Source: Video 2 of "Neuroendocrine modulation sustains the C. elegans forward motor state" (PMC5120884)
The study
The authors examine the anatomy, development and function of RID, a single neuron with its cell body in the dorsal head and an axon running along the dorsal nerve cord to the tail. They use electron microscopy, genetics, calcium imaging, ablation and optogenetics.

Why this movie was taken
To record neuronal activity while the animal moves spontaneously. Third-stage (L3) larvae carry Pflp-14-GCaMP6::cherry (hpIs587), expressed in RID and several other neurons. The same field is shown twice through a beam splitter: left, RFP (mCherry, a reference for motion and focus changes); right, GCaMP6 (brighter when calcium rises). The worm is on an agar pad under a spacer-supported coverslip, which leaves it free to move; the microscope has a motorised stage. Methods: 20x objective, 10 frames per second, 3 min per recording; the playback rate of this file is unsure. No clock, scale bar or cell labels are visible in the frames supplied, so which spot is RID is not marked.

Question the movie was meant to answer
Does the calcium signal in any labelled neuron change as the animal moves, and is any change related to the direction or speed of movement?

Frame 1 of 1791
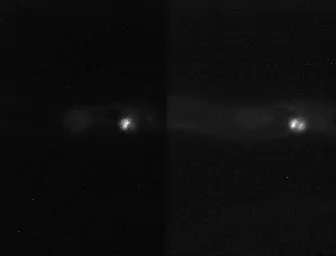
RID is a single neuron in the dorsal head of this L3 larva, with an axon that runs down the dorsal nerve cord to the tail. This route lets it release peptide along much of the body, and FLP-14, whose promoter drives the sensor here, is one likely cargo. When such a neuron depolarises, voltage-gated channels admit calcium, which triggers fusion of peptide-filled dense-core vesicles. GCaMP6 brightens as it binds that calcium, whereas mCherry does not respond to it, so a rise in GCaMP6 relative to mCherry would report activity rather than movement or refocusing. The experiment asks whether this activity follows the direction or speed of crawling.

At the start, the worm lies nearly straight, its body faintly outlined in the GCaMP6 view. One compact group of labelled cell bodies dominates both views. It spans a large fraction of the body width and looks two-lobed in GCaMP6, so it probably contains several overlapping neurons rather than one soma; RID cannot be singled out. The dim, rounder patch beside it may be the pharyngeal bulb or out-of-focus tissue. GCaMP6 is readily detectable, but one frame gives no baseline, so neither calcium level nor crawling direction can yet be judged.

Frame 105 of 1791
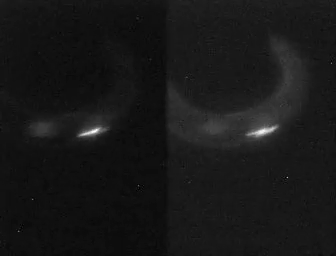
The larva crawls forward, then probably reverses briefly before curling. For about 9 s (at the recording rate), body-wall muscle contracts alternately on the two sides: each bend forms at the head and passes tailward beneath the labelled neurons, one cycle taking about 3 s. At about 9.4–10.3 s, the last bend instead moves headward onto the neurons, the body slips tailward, and the free tip, the nose, comes into view. The backward motor circuit has probably taken over for a moment. The head then curls deeply.

The cluster resolves into at least two cell bodies. The dim patch behind them sometimes sharpens in GCaMP6 into a small, tapered spot much narrower than the body, so it is probably another labelled neuron lying out of focus.

One soma, the anterior, is dim in mCherry but about as bright as its neighbour in GCaMP6, so it may hold more calcium. Around the reversal, the GCaMP6-to-mCherry ratio of both somata falls by roughly a fifth or more. That would fit a calcium fall during backward movement, but motion smear in these frames leaves it tentative.

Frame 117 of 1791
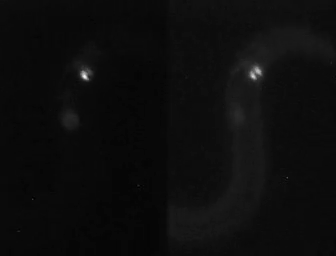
The larva has returned to forward crawling. The head advances around the curl, with the labelled neurons and then the dim patch behind them following the same track. The deep bend, which held the neurons at the start, ends up well behind that patch. It has therefore travelled tailward along the body, as motor neurons pass contraction back along the body wall, while the head begins a new bend to the opposite side. The neurons stay on one flank and so pass from the outer to the inner side of a bend. If this is RID's dorsal side, the new bend is dorsal.

The two somata separate again. The anterior cell stays much dimmer than the posterior one in mCherry but about equal in GCaMP6. In this first second of forward movement, the GCaMP6-to-mCherry ratio of both cells stays near the low level reached around the reversal, so a forward-linked calcium rise is not yet shown.

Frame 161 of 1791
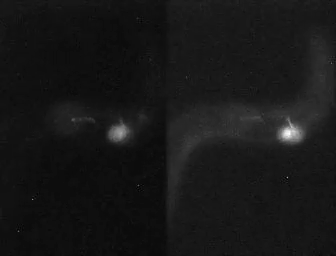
The larva sustains a forward run, completing about one and a half undulation cycles: its posture nearly repeats at about 30-frame intervals, or 3 s at the recording rate. Each bend forms at the head, then passes the neurons and moves tailward, so the motor circuit is propagating a steady contraction wave without reversing.

Calcium probably climbs in the somata as the run continues. The anterior soma's GCaMP6-to-mCherry ratio goes from about 2.0 to 2.7–2.9 and the posterior one's from about 0.7 to 1.0 over some 4 s, recovering from the dip around the reversal. A neuron that supports forward crawling would do this, although changing focus could contribute. The blur of both somata at the end affects both views.

The labelled neurons also reveal their wiring. A process leaves the somata and crosses the body, perhaps through the nerve ring, while a separate fibre segment runs lengthwise behind it, over the posterior patch and away from the somata's flank. RID's main axon runs dorsally, so if the somata are dorsal this fibre belongs to another neuron or to a ventral process; continuity is not visible.

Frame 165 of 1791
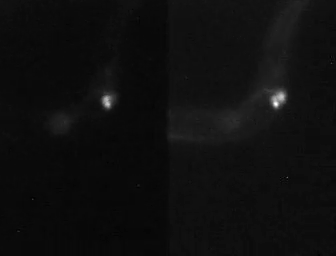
The larva continues its forward run, with the same contraction wave passing tailward beneath the labelled neurons. The bend that lay just ahead of the somata now sits around them and behind them toward the posterior labelled patch, while the head starts to curve the opposite way. The somata stay on the stretched, outer flank, so muscle on the opposite side is probably the side contracting here. This takes four frames, about 0.4 s at the recording rate.

As the somata come back into focus, the cluster resolves into at least three lobes in GCaMP6, so the earlier two-cell picture may be too simple: the bright posterior "cell" could be two close somata. The anterior cell is still dim in mCherry but strong in GCaMP6. That ratio survives the blur, so the blur was focal and hid no lasting calcium change. A process still crosses from the cluster toward the inner flank, but the lengthwise fibre has faded, and its link to any soma remains unproven.

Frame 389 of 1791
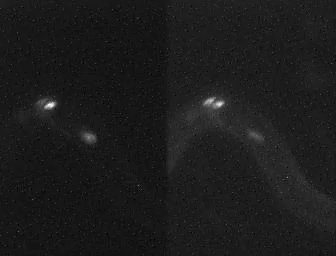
The larva crawls forward throughout, with every bend passing tailward and no reversal, and turns by biasing its bends toward one side. Over about 22 s at the recording rate, the axis from the posterior patch to the somata rotates by roughly 130°, mostly in the middle of the interval. The turn is away from the somata's flank, so it would be ventral if that flank is dorsal.

The main cluster's calcium signal rises and then falls during this run. Its GCaMP6-to-mCherry ratio climbs from about 1.2 to a peak near 1.6 at about 24 s, mostly in the posterior soma, and declines to about 1.0 by the end. The mCherry dims near the peak, so focus may add to it, but the trend spans several bends and cannot be bend-locked. The anterior soma keeps the higher ratio, ending near 2.

The posterior patch gains on the somata in both views while its own ratio stays near 0.5–0.6, so it is coming into focus rather than becoming active. It sharpens to a tapered soma, which rules against the pharyngeal bulb. Another small, faint body appears ahead of the cluster.

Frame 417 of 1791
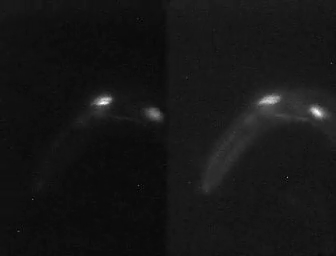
The larva continues forward for about 2 s (at the recording rate), then switches to reversing. The bend around the somata first passes tailward beyond the posterior patch while the head bends the opposite way. From about 41 s that bend lies at the patch and somata again, and the retreating nose comes into view. Headward propagation means the motor circuit has switched to its backward pattern.

Two labelled cells change in opposite directions. The posterior patch's GCaMP6-to-mCherry ratio begins to climb about 1 s before the reversal and then rises steeply as it starts, reaching two to three times its earlier level, while its mCherry changes much less. Focus explains this poorly, because the patch came into focus earlier without such a change. The anterior soma of the main cluster falls from about 2.0 to 1.6 as the reversal begins, while its posterior neighbour holds. In earlier work, RID's calcium falls at forward-to-backward switches (PMC6892467), so the anterior soma fits RID better than the patch does. Neither is identified.

The crossing process now appears to curve into the lengthwise fibre, supporting their continuity.

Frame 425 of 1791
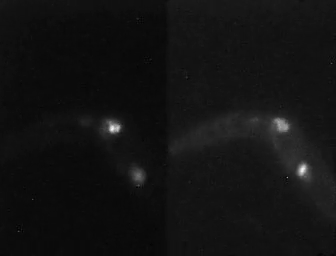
The larva is reversing, which confirms the switch in the last note. The body slides backward through its own bend: the posterior patch leaves the curve and its surroundings straighten, the somata reach the apex, and the bend extends into the head. Curvature has therefore moved headward along the body, as expected when the backward motor circuit drives the wave. The head also unbends, so a head swing accompanies the reversal without explaining it.

The patch's calcium signal peaks in these 0.8 s: its GCaMP6 core outshines the somata while its mCherry stays dim, with a ratio about three to four times that before the episode. The somata go the other way. The anterior soma's ratio drops to about 1.4 from 2.0 before the reversal and the posterior one's slips from about 0.7 to 0.6, while mCherry stays bright, so calcium is probably falling in the anterior cell at least; brief blur adds uncertainty.

The patch lies nearer the flank opposite the somata, so probably only one of the two is dorsal. RID's calcium is known to be low during reversals (PMC6892467), which argues against the patch being RID and favours a reversal-linked neuron of another class.

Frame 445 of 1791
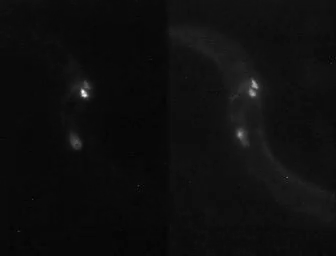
The larva ends its brief reversal and switches back to forward crawling. First, the bend behind the posterior patch moves headward onto the somata and straightens the old one out through the head. Then, from about 43.5 s (at the recording rate), the head bends the opposite way, that new bend reaches the neck, and the preceding bend slips tailward behind the patch. The premotor circuit has probably handed control from its backward to its forward pattern.

The patch's GCaMP6 core is very bright early, then dims while its mCherry holds steady, its ratio falling by about a third from the peak. Defocus fits poorly, so calcium is falling as backward movement ends. The GCaMP6 core sits ahead of the mCherry centre, so the patch may contain two overlapping cells or an active front part.

The somata regain two clear GCaMP6 lobes as focus improves, but their ratios stay low, about 1.4–1.7 in the anterior cell and 0.6 in the posterior one. The fall around the reversal is therefore not just blur, and neither cell has yet responded to the return of forward movement.

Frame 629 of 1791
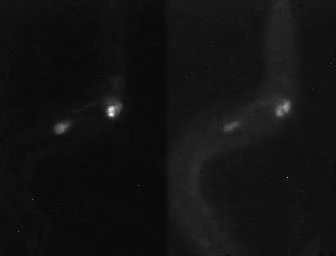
The larva settles into a sustained forward run, every bend passing tailward, while its heading swings back by roughly 85°. The anterior soma of the main cluster responds strongly to the return of forward crawling. Its GCaMP6-to-mCherry ratio about doubles within some 1.5 s, from about 1.7 to 3.5 at around 46 s (at the recording rate), and it outshines its neighbour. The posterior soma beside it stays near 0.6 during this jump, so motion or focus fits poorly. The ratio then declines to about 1.6 by the end. A low during reversal and a surge when forward movement resumes is RID's known pattern (PMC6892467), so this soma is the best RID candidate here. AVB, a forward command interneuron, also expresses flp-14 (PMC13732711), so identity is not proven.

During the surge, a thin bright line runs tailward along the somata's flank behind the patch. It could be RID's dorsal-cord axon, though it cannot be traced to the soma.

The patch's calcium episode ends: its ratio returns to baseline by about 51–52 s, although its mCherry stays visible. The fibre on the opposite flank nearly reaches the patch's front and may be that neuron's process.

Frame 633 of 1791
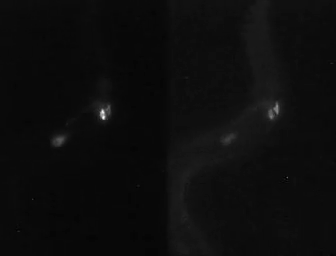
The larva is still crawling forward. Within about 0.4 s at the recording rate, the bend behind the posterior patch moves farther tailward, while the segment carrying the neurons rotates as the neck bend spreads toward it. The motor circuit is passing curvature from head to tail. The nose makes a faster side swing away from the somata's flank, then partly re-extends, probably through head motor neurons that steer separately from the body wave.

No neuron shows a clear calcium change. The patch dims slightly in both GCaMP6 and mCherry, as does the body background, so focus or display scaling explains it better than falling calcium. The somata sharpen into two bodies in both views; the anterior one keeps its high GCaMP6-to-mCherry ratio.

In mCherry, the fibre now arcs from the crossing process to just ahead of the patch, strengthening the case for one continuous neurite, though it still cannot be traced into that soma.

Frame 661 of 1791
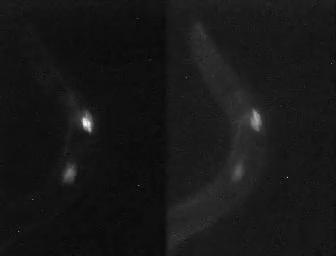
The larva keeps crawling forward but probably steers, its head circuit overriding the normal alternation of bends. Over 2.8 s at the recording rate, the bends behind the posterior patch move farther tailward, so the backward pattern has not taken over. The head first swings toward the somata's flank by mid-interval, but that bend fades instead of developing. The head then curls deeply the opposite way, and as it reopens, curvature settles around the somata and patch, leaving one long same-sided bend. Head and neck muscles on the inner flank are probably contracting more strongly there.

No labelled neuron shows a clear calcium rise during this manoeuvre. The late brightening of the patch's GCaMP6 comes with brighter mCherry and body background. The anterior soma keeps its higher GCaMP6-to-mCherry ratio until both cells merge in both views, which suggests tissue rotation or defocus.

The crossing process now arcs along the inner flank toward the patch in both views, supporting a single neurite, though its soma remains unproven.

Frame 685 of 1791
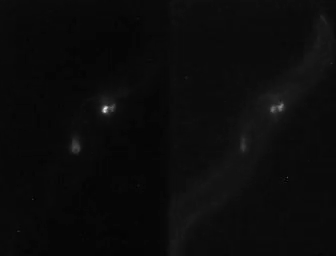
The larva breaks its forward run with a short reversal, then resumes forward crawling. In the first second or less (at the recording rate), the body slides back along its path: the bend behind the posterior patch returns headward toward the patch, the patch-to-somata segment tilts back to its earlier angle, and the head straightens out of its curl. The backward motor circuit has probably taken over briefly. From about 67 s, a new head bend toward the somata's flank travels back to the somata and the preceding bends move tailward again. The nose finally begins to curve the opposite way.

The posterior patch does not repeat its earlier calcium rise: its GCaMP6-to-mCherry ratio stays near 0.5 through this reversal. Its cell is therefore not activated by every backward movement, or responds only to longer ones. The anterior soma's ratio dips slightly, from about 1.5 to 1.3, and recovers as forward movement returns. This is the same direction as around the earlier reversals, but small enough to be noise or blur.

As the somata sharpen, mCherry shows two bright lobes beside the dimmer anterior cell. These could be two somata, or one with its nucleus excluding the sensor.

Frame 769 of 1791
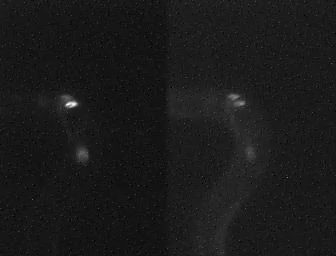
The larva keeps crawling forward for about 8 s (at the recording rate), then steers into a deep turn. An early bend passes from the somata to the posterior patch and then behind it while the head swings toward the somata's flank, so the motor circuit is still sending curvature tailward. The head then bends the other way and stays there for the last 3 s or so, longer than the roughly 1.5 s half-cycle seen earlier. It curls deeply, and the bend spreads back over somata and patch. Head and neck muscles opposite the somata probably sustain their contraction; this would be a ventral turn if the somata are dorsal.

No neuron shows a calcium change matching this turn. The patch's modest late GCaMP6 gain comes with rising background in both views, unlike its rise around the reversal near 42 s. The anterior soma keeps a higher ratio than its neighbour, although it has declined slowly to about 1.2 over the forward run.

In GCaMP6, the neurite now reaches almost to the patch's front, strengthening its assignment to a patch neuron, probably one sending its process forward to the nerve ring.

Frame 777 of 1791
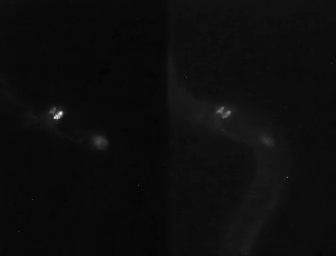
The larva moves out of the deep turn and back into forward undulation. Over about 0.8 s at the recording rate, the bend around the somata and patch slides tailward until its apex lies at and just behind the patch. The neck between them swings as one piece, and the head then curves the opposite way, toward the somata's flank. The turn was therefore an exaggerated, prolonged bend that rejoined the normal wave: head motor neurons probably switched sides while body motor neurons passed the old bend tailward.

No labelled neuron shows a clear calcium change as the turn resolves. The patch's GCaMP6 stays dim relative to the somata, and its small loss comes with a darker background in both views. The anterior soma keeps its high GCaMP6-to-mCherry ratio.

The process in mCherry follows the inner flank but stops short of the patch. In GCaMP6 it coincides with the body edge, so the GCaMP6 continuity in my last note may be overstated.

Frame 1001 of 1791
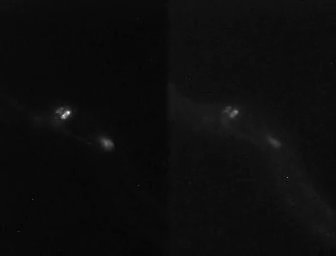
The larva keeps crawling forward on much the same heading for about 22 s (at the recording rate), but slows markedly. Bends still pass tailward, with no clear reversal, yet they travel several times more slowly by the end, and the interval between successive bends to the same side lengthens from about 5 s to about 10 s. Motor neurons on the two flanks are alternating at a lower rate, so forward drive has probably fallen.

The anterior soma loses its calcium signal as the animal slows. Its GCaMP6-to-mCherry ratio halves, from about 1.2 to 0.5–0.6, while the posterior soma stays near 0.45 and the posterior patch near 0.5. All carry the same fused sensor, so bleaching should have lowered them alike; falling calcium in this cell is the simplest reading, though a change of depth could contribute. In earlier work, RID's activity correlates with velocity (PMC6892467), which this parallel decline would fit.

The patch's mCherry has a round rear and a tapered front, while GCaMP6 fills mainly a slender part, which fits two overlapping cells. The fibre repeatedly points to that taper, and a small spot on it, perhaps a varicosity, recurs just ahead.

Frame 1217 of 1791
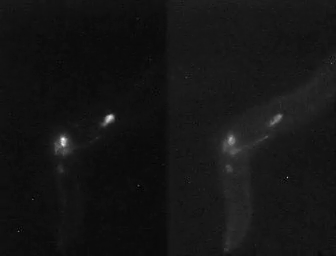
The larva continues slow forward undulation, bends passing tailward with pauses, and turns by about 70° away from the somata's flank. Successive bends to the same side are roughly 4 to 12 s apart (at the recording rate), so motor output is slow and irregular. By the end the neck is sharply bent away from the somata's flank.

No labelled neuron shows an abrupt activity change. The two somata drift up slightly in GCaMP6-to-mCherry ratio, to about 0.6–0.7, and the anterior one no longer stands out from its partner, so its earlier high signal has not returned. The posterior patch ends brighter in GCaMP6, but its mCherry also becomes sharper and stronger and its ratio stays near 0.5. The patch repeatedly resolves into a larger rear body and a smaller front one, strengthening the two-cell reading, although the front body could be a swollen process. A small labelled body ahead of the cluster also becomes clear in both views; it lies beyond both somata and is a separate cell or swelling.

The GCaMP6 fibre finally runs sharply along the inner flank, beside rather than into the patch's front, so it could instead be a nerve-cord axon passing the patch.

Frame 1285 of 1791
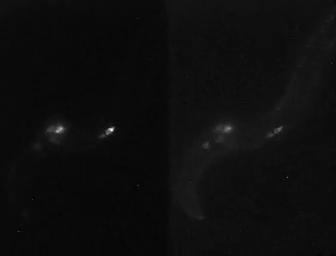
The larva still crawls forward slowly. The bend at the somata travels tailward past the posterior patch, then a bend toward the somata's flank forms in the head and follows it through neck, somata and patch. The head finally curls the other way. Almost one cycle takes 6.8 s at the recording rate, against about 3 s early on, so the motor circuit is alternating the two flanks at a low rate.

No labelled neuron shows a clear calcium change within this slow cycle; ratios stay near 0.6–0.7 in the somata and 0.45 in the patch. The somata and patch lose GCaMP6, but body background and mCherry haze fade too. The small body ahead of the cluster stays distinct in GCaMP6 and faint in mCherry. It resembles the anterior soma in this but lies farther toward the nose, with that soma still visible beside its partner, so it is a different structure.

The fibre keeps to the flank opposite the somata as that flank goes from inner to outer. Midway, the patch separates into a round rear body, a smaller front one and a spot ahead, nearly in line. This partly restores the fibre-to-patch link and favours a beaded process over a second soma.

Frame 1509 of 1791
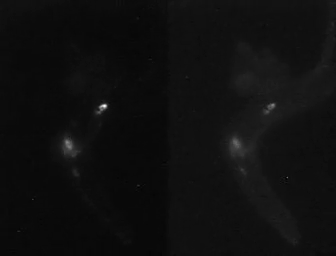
The larva makes clear forward progress while its head bends alternate between flanks. A diffuse patch outside the body, presumably stationary, first lies near the nose, then passes the neck and ends behind the labelled neurons. Over the last 11 s or so (at the recording rate), the worm therefore advances by more than the distance from nose to posterior patch. Bends keep moving tailward, slowly and with pauses but without a clear reversal, so forward motor output dominates.

No neuron shows an abrupt calcium rise during this advance. The main cluster's GCaMP6-to-mCherry ratio drifts up by perhaps 15%, within what slow focus change could produce. The posterior patch's GCaMP6 shifts with focus and display scaling, and the main cluster finally blurs in both views. The small body ahead of it, earlier clearer in GCaMP6, ends clearer in mCherry. Its high ratio is thus not constant, but falling calcium, focus or another overlapping cell could explain this.

The fibre repeatedly arcs from the cluster toward the patch's tapered front, with a spot between them as the neck bends both ways. This strengthens the neurite link, although its entry into a patch soma remains unresolved.

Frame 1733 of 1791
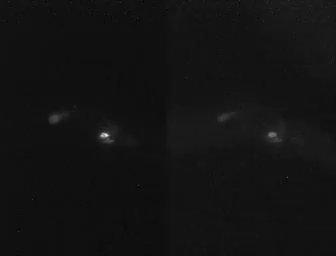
The larva makes another sharp turn away from the somata's flank, then continues slowly on a new heading. In the first 7.5 s or so (at the recording rate), its head curls deeply, the patch-to-somata axis rotates by about 100°, and the trailing body still curves behind the straighter neck. Head and neck muscles opposite the somata probably sustained contraction, with the body following the bend forward. The head then swings to both sides with less reorientation, while body bends creep tailward and at times almost stall, so forward drive is weak here.

No neuron shows a clear calcium rise with the turn. The main cluster's GCaMP6-to-mCherry ratio sinks slightly, from about 0.7 to 0.6. The patch's GCaMP6 falls and partly recovers, but its mCherry dims and blurs at the same moments while the main cluster sharpens, and its ratio stays near 0.5–0.6, so depth or body roll explains this best.

In mCherry, the fibre now runs from the crossing process to the spot at the patch's front, strengthening the neurite link. Another faint process extends from the small anterior body toward the nose, perhaps a sensory dendrite.

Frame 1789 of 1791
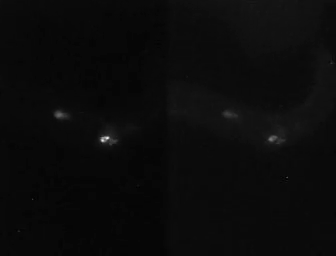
The larva closes the recording with a slow forward half-cycle. The bend toward the somata's flank first encloses patch and somata, then slips tailward behind the patch, whose tapered front swings round with the neck. The neck then changes little for about 2 s (at the recording rate), before the head curls quickly the opposite way and the somata end on the outer flank. Motor neurons on the two flanks have swapped, but over about 5 s rather than the early 1.5 s, so forward drive is probably weak now.

No neuron shows a calcium change tied to the late curl. The patch dims slightly in GCaMP6, no more than focus explains, and both main somata remain low, with GCaMP6-to-mCherry ratios near 0.5–0.6. The anterior one started the recording above 2. Its signal has therefore stayed low in this slow state while the patch is back at the level it had before its single episode.

The brightest soma sharpens into a ring in mCherry, favouring one cell with a sensor-poor nucleus over the two somata I considered.

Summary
RID, a peptide-releasing neuron, is expected to release its cargo along the body when calcium enters it. In this fused sensor, GCaMP6 reports that calcium and mCherry controls for movement and focus. Locomotion itself comes from motor neurons that alternately contract the dorsal and ventral muscles and pass each bend along the body.

At the recording rate, the larva mostly crawls forward, with three short reversals: probably at about 9.4–10.3 s, clearly at 41–43 s, and briefly at about 66–67 s. It turns by about 130° at 16–39 s, curls deeply at 74–77 s, and turns by about 100° at 151–158 s. Early cycles take about 3 s. From about 80 s bends travel several times more slowly, and cycles mostly take 5–12 s.

Two labelled cells change most. The anterior soma of the main cluster has a GCaMP6-to-mCherry ratio above 2 during fast crawling. It falls to about 1.4 at the 42 s reversal, rises to about 3.5 within 1.5 s of the surge beginning as forward movement resumes, then declines to 0.5–0.7 by 95 s and stays low. Its posterior neighbour rises near 24 s, then sinks from about 1.4 to 0.4–0.6. The posterior labelled body does the opposite at 42 s: its ratio starts to climb about 1 s before the reversal, peaks during it at about four times baseline, and returns by about 52 s.

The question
Yes: calcium changes in at least two labelled cells as the animal moves. The anterior soma is lower during reversal and higher in forward runs, most clearly across frames 389–466 (2.0, 1.4, then 3.5), with a weaker dip and recovery around frame 100. Its long decline parallels the slowing of forward crawling. The posterior body's ratio stays level from frame 520 onward, and bleaching of the same sensor should have lowered both, so bleaching alone does not explain the decline. In other work with this sensor, RID's calcium rises at backward-to-forward switches, falls at the reverse switch and correlates with velocity (PMC6892467). The anterior soma is thus the best RID candidate.

The posterior body is active around one reversal but not around the one at frames 661–670, so it does not simply report backward movement.

Limits: RID is unmarked, one animal gives few reversals, neighbouring somata overlap, and the link to speed rests on one slow trend.

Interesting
1. The anterior soma surges when forward crawling resumes. Its release could help sustain the forward state, or it could follow the forward command neurons. AVB, another flp-14-expressing neuron (PMC13732711), could produce the same signal. Confidence is moderate for the change, lower for the identity. Identify the cell with a RID-specific marker or NeuroPAL, align traces to many reversals, then silence it.

2. The cluster's calcium and crawling speed decline together between about 30 and 95 s. Either could drive the other, or arousal could set both. Confidence is moderate for the parallel, low for cause. Track whole-body speed with ratio traces, and vary arousal and illumination.

3. The posterior body's calcium starts rising just before one reversal, opposite in sign to the anterior soma, but not at a later one. It may respond to longer reversals or to whatever triggers some of them. Confidence is low. Identify it, compare short and long reversals, then silence or activate it.

